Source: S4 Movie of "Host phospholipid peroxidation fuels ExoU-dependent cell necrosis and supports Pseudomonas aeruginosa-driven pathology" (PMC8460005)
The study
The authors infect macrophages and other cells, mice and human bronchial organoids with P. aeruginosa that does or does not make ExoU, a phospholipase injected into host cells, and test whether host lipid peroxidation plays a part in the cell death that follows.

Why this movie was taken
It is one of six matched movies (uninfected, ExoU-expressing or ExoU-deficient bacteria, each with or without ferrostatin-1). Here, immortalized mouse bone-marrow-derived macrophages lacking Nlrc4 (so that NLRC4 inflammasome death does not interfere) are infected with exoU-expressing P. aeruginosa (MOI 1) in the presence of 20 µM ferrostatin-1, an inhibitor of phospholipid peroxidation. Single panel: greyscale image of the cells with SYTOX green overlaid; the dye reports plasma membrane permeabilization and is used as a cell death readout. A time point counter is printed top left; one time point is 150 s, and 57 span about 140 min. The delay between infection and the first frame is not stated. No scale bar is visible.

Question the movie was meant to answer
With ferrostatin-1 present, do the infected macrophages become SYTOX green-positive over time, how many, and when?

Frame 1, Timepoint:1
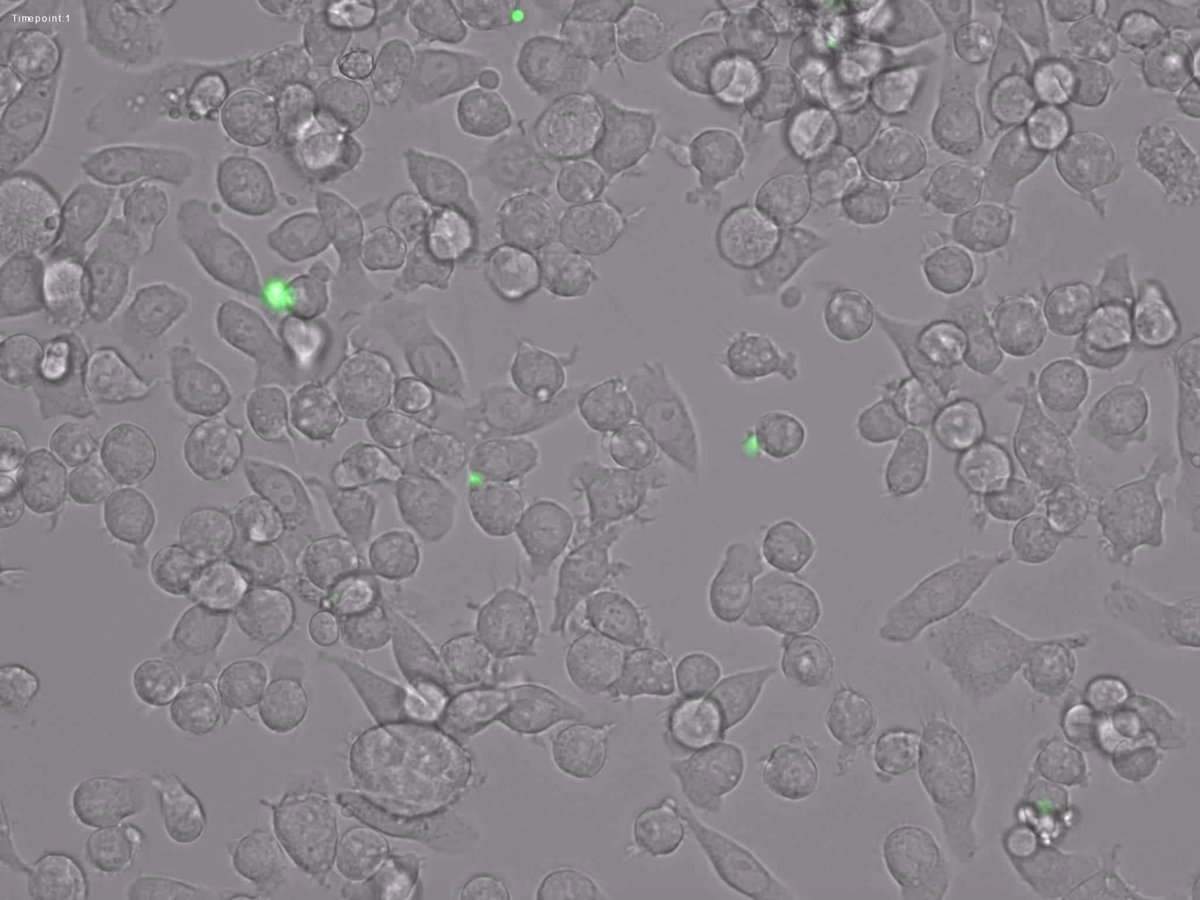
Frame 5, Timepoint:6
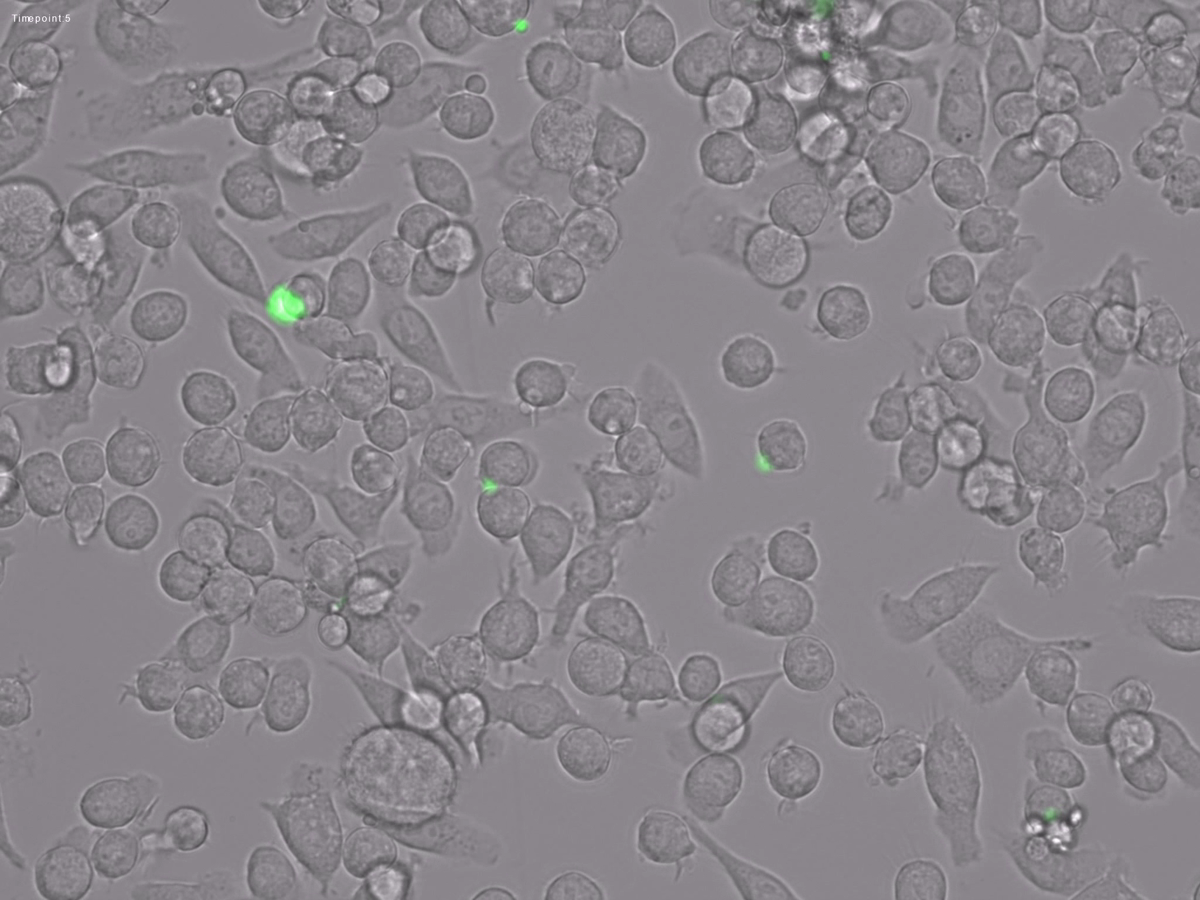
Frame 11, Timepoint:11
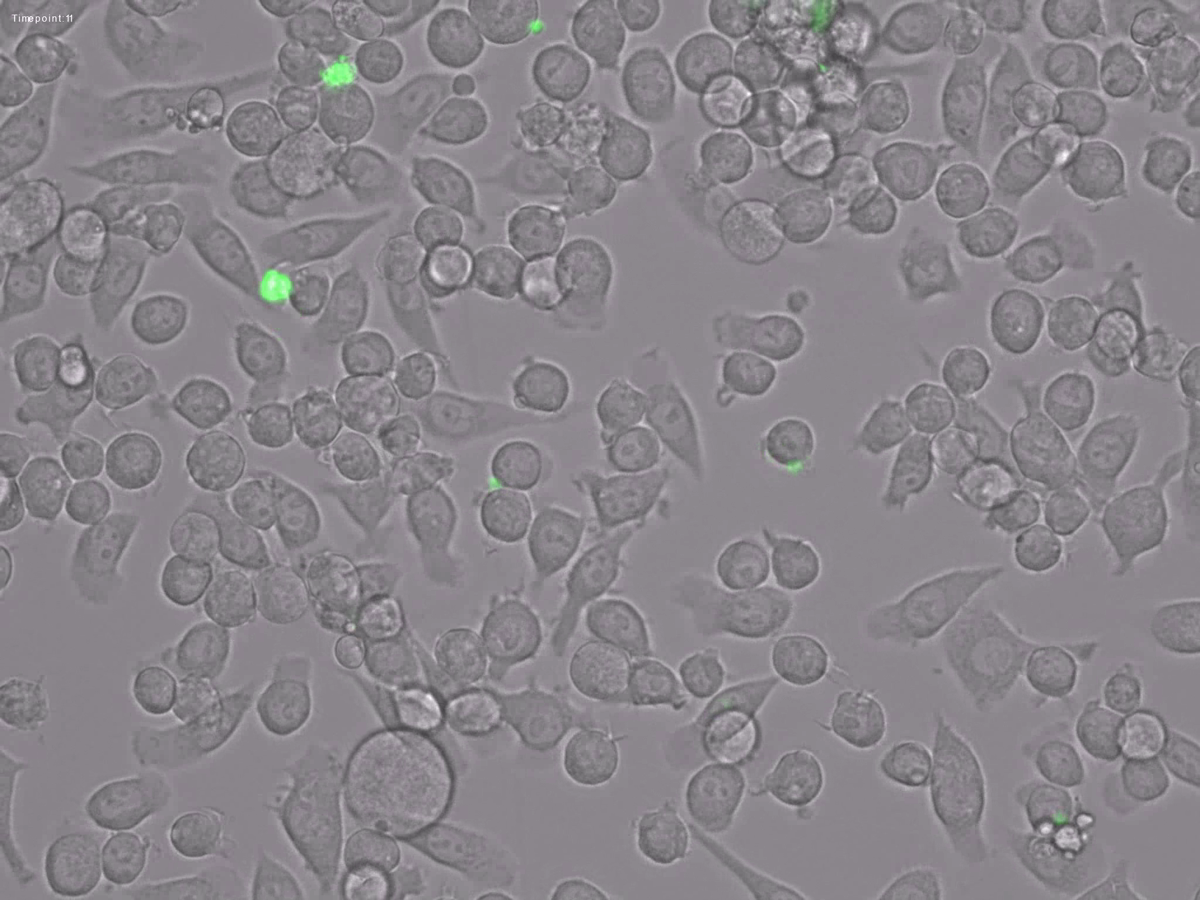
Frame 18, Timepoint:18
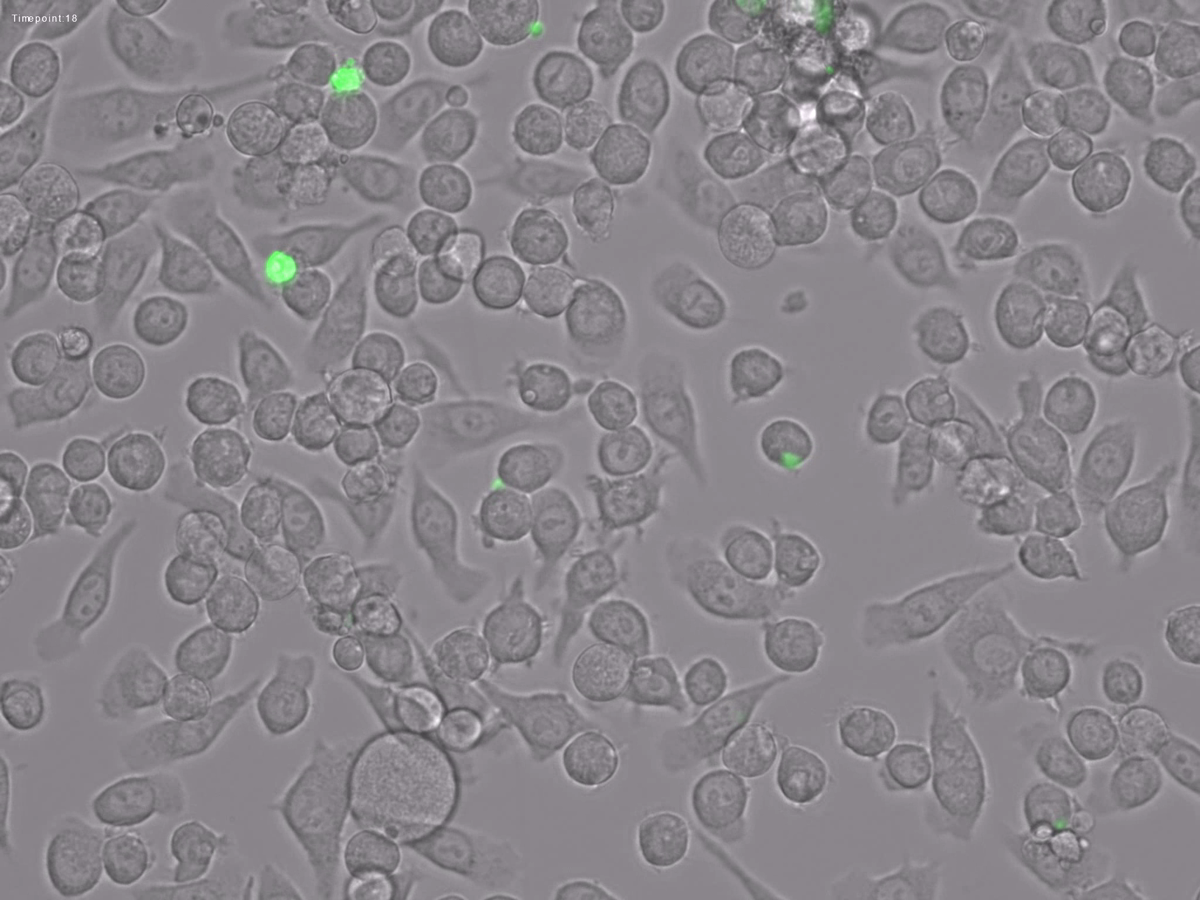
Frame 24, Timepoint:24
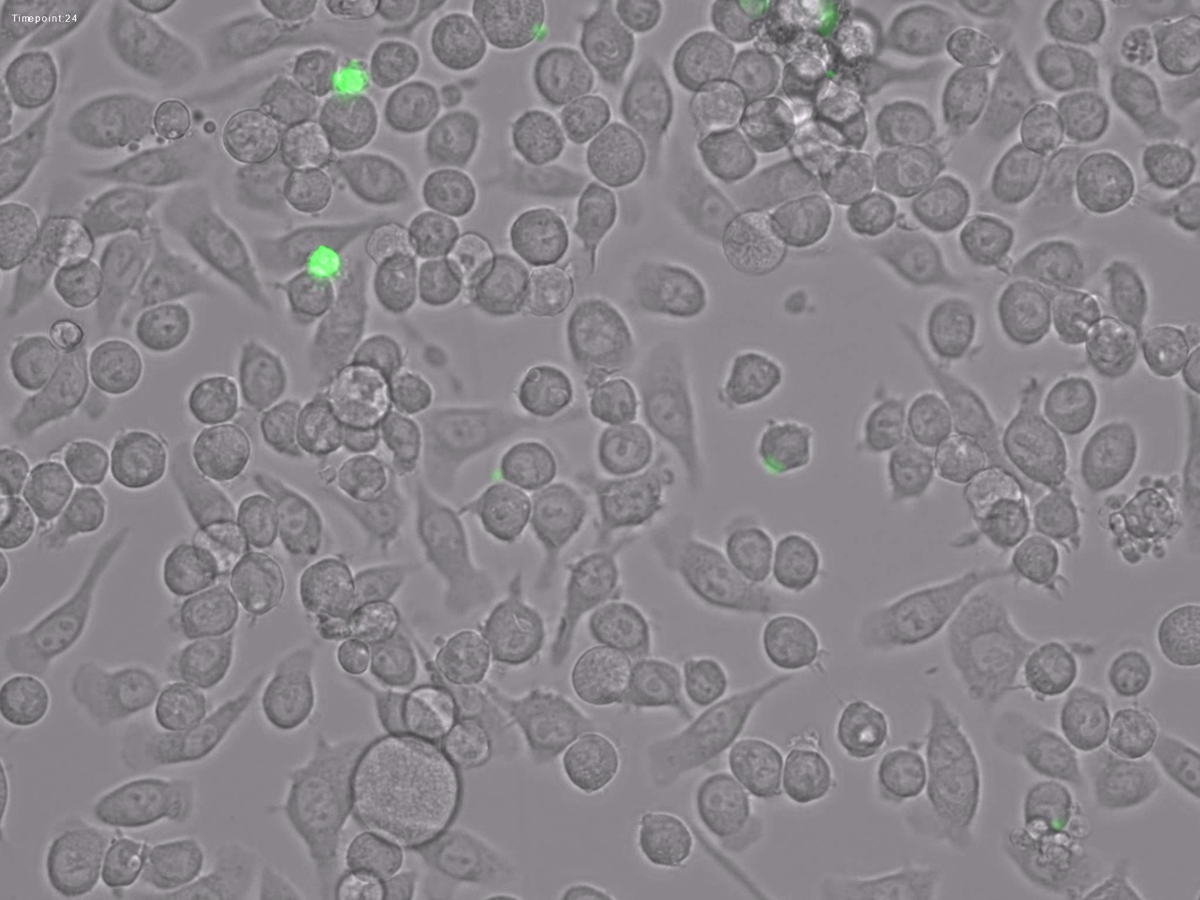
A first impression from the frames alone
Two 'new' SYTOX events are probably old, already dying bodies that finally leak. Seen in frames: the left body is already small, bright and bean-shaped at frame 1. It rides on the same macrophages, becomes rounded, then two-lobed, then a smooth pale sphere (about frames 39-42), and shows patchy dye by 44. The upper-left body sits in a row of vesicles from the start, is a smooth sphere with dark inclusions for many time points, and turns granular with dye patches at 44. Both keep dye out for more than 100 min while looking abnormal. Inference: these are late secondary necrosis of bodies abnormal since the first frame, not acute lysis of healthy macrophages. The ferrostatin-resistant count would then overstate lysis of intact infected cells. This refines the notes, which time the collapse but not the long abnormal state before it.

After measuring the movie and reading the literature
Early "new deaths" were cells already dying
In a movie of ferrostatin-1-treated infected macrophages, the two cells said to die at about 108 minutes had been small, abnormal remnants since the first frame, and 7 of the 10 new dye events that could be classified came from such remnants or from a visibly apoptotic cell rather than from intact cells.

A dye that marks leaky cells cannot say whether they were healthy shortly before. The first reader proposed that two late dye-positive objects under ferrostatin-1 were old dying bodies. No apoptosis marker, blinded scorer or second field is available, so the cause is inferred; the prior state is seen.

The left body is a small refractile bean at frame 1, on a macrophage pair. It becomes a compact sphere, two lobes, then a pale smooth sphere, and collapses at frame 43. The upper-left body starts as a small refractile sphere among vesicles, clears, and bursts at 44. They measure 34 and 36 px against 52 and 54 px for one intact neighbour each. Both kept dye out for about 105 min.

Of 12 new dye tracks, six began as small or abnormal bodies and one went from adherent (frame 19) through blebbing (20) to a swollen sphere and dye (56) in view. Three full-size cells lysed at frames 53-57 and two are unclear. So 7 of 10 classifiable events are not lysis of intact cells.

Uninfected movies and exoU-deficient infection without the drug show the remnant kind in 11 of 11 classifiable events. ExoU infection without the drug is the positive case: 33 of 37 are full-size cells that usually round up and burst, 26 of them before frame 53.

Results against a simple story: exoU-deficient infection with ferrostatin-1 has four intact-cell events, from about frame 34, so the three late ones here are not shown to be due to ExoU. Stained area separates remnants from S3 lysis (p=0.014) but not from S6 lysis (p=0.91). Prior state differs from S3 (p=0.0005, unblinded) but not significantly from the controls (p=0.09) or S6 (p=0.12).

The best explanation is secondary necrosis of background apoptotic cells; apoptosis induced before the first frame remains possible. Bleb-then-balloon death in macrophages and lags of 45 min to 3 h are published. In the passages and figures read, the paper cites the movies for protection and does not score prior state. Its bulk curve rises late with the drug, in the same direction as the late intact-cell lysis.

The reader is right that the count overstates lysis of intact cells. In these single fields the correction does not weaken the authors' claim of delay. It is a caution about the readout, not a new mechanism.

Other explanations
1. Acute ExoU lysis of healthy macrophages: rejected for both bodies. The late intact events e13, e14 and e17 look like it, but S6, without ExoU, has four such events, so ExoU is not shown to be their cause. About 2% for the two bodies.
2. Apoptosis induced by infection before frame 1: not excluded, since the delay before imaging is unstated; the same remnants are present at frame 1 in uninfected S1 and S2. About 13%.
3. Debris or another cell moving in: not seen for these two in dense strips, though it occurs elsewhere (S1 e1, e4; S2 e2, e3). About 3%.
4. Focus or display artefact: refractility changes in the early frames, but phase collapse and dye entry coincide within 1-2 frames while neighbours stay dark. About 2%.
5. Ferrostatin-1 makes the remnants: unlikely, as S1, S3 and S5 without it have them.

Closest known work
Nearest opened: PMC5216131 (passages): macrophages bleb, then balloon into GSDME/DFNA5-dependent secondary necrosis. Same: the bleb-then-balloon sequence of e15. Differs: etoposide or VSV, mechanism tested there and not here.
PMC5253725 (passages): live imaging separates primary from secondary necrosis, interval 45 min to 3 h. Same: lag of that order and the need to track back. Differs: FRET reporter, drugs.
PMC8289853 (passages): SYTOX-type dyes report secondary necrosis and differ by dye. Differs: L929 cells, anti-Fas.
PMC8929383 (passages): ExoU in BMDMs, mitochondrial damage; nothing found on remnants.
Abstracts only: PMC5630647, PMC6797504 and PMC12697764.
Left as new: only the event-by-event correction of these six movies.

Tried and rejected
Raw green-object counts: include specks, split nuclei and drifting debris. Out-of-focus passing objects in S3 frames 6-7, S2 e2 and e3, and S1 e4 dropped after viewing. Green area as a classifier: rejected, because ranges overlap and it fails against S6. Ring fit: failed on e17 and off-centre on e14, so used only for the isolated remnants and two neighbours. Prior state, main 3/7 against S3 33/4: p=0.0005, descriptive only, as cells share a field and scoring was unblinded; main against S6, p=0.12 (0.30 with the giant cell), and against controls, p=0.09, are not significant. S3 scoring: 45 tracks viewed, 33 intact, 3 remnant, 1 apoptotic, 7 unclear, 1 split duplicate. The early S3 events e6 and e7 (frames 8 and 11) are unclear; if intact, first intact lysis there would be earlier than 15. S2 e9, a small speck, was not scored. Controls were read from fixed crops, not tracked. First run of a check stopped on its last seeds; rerun in a check.

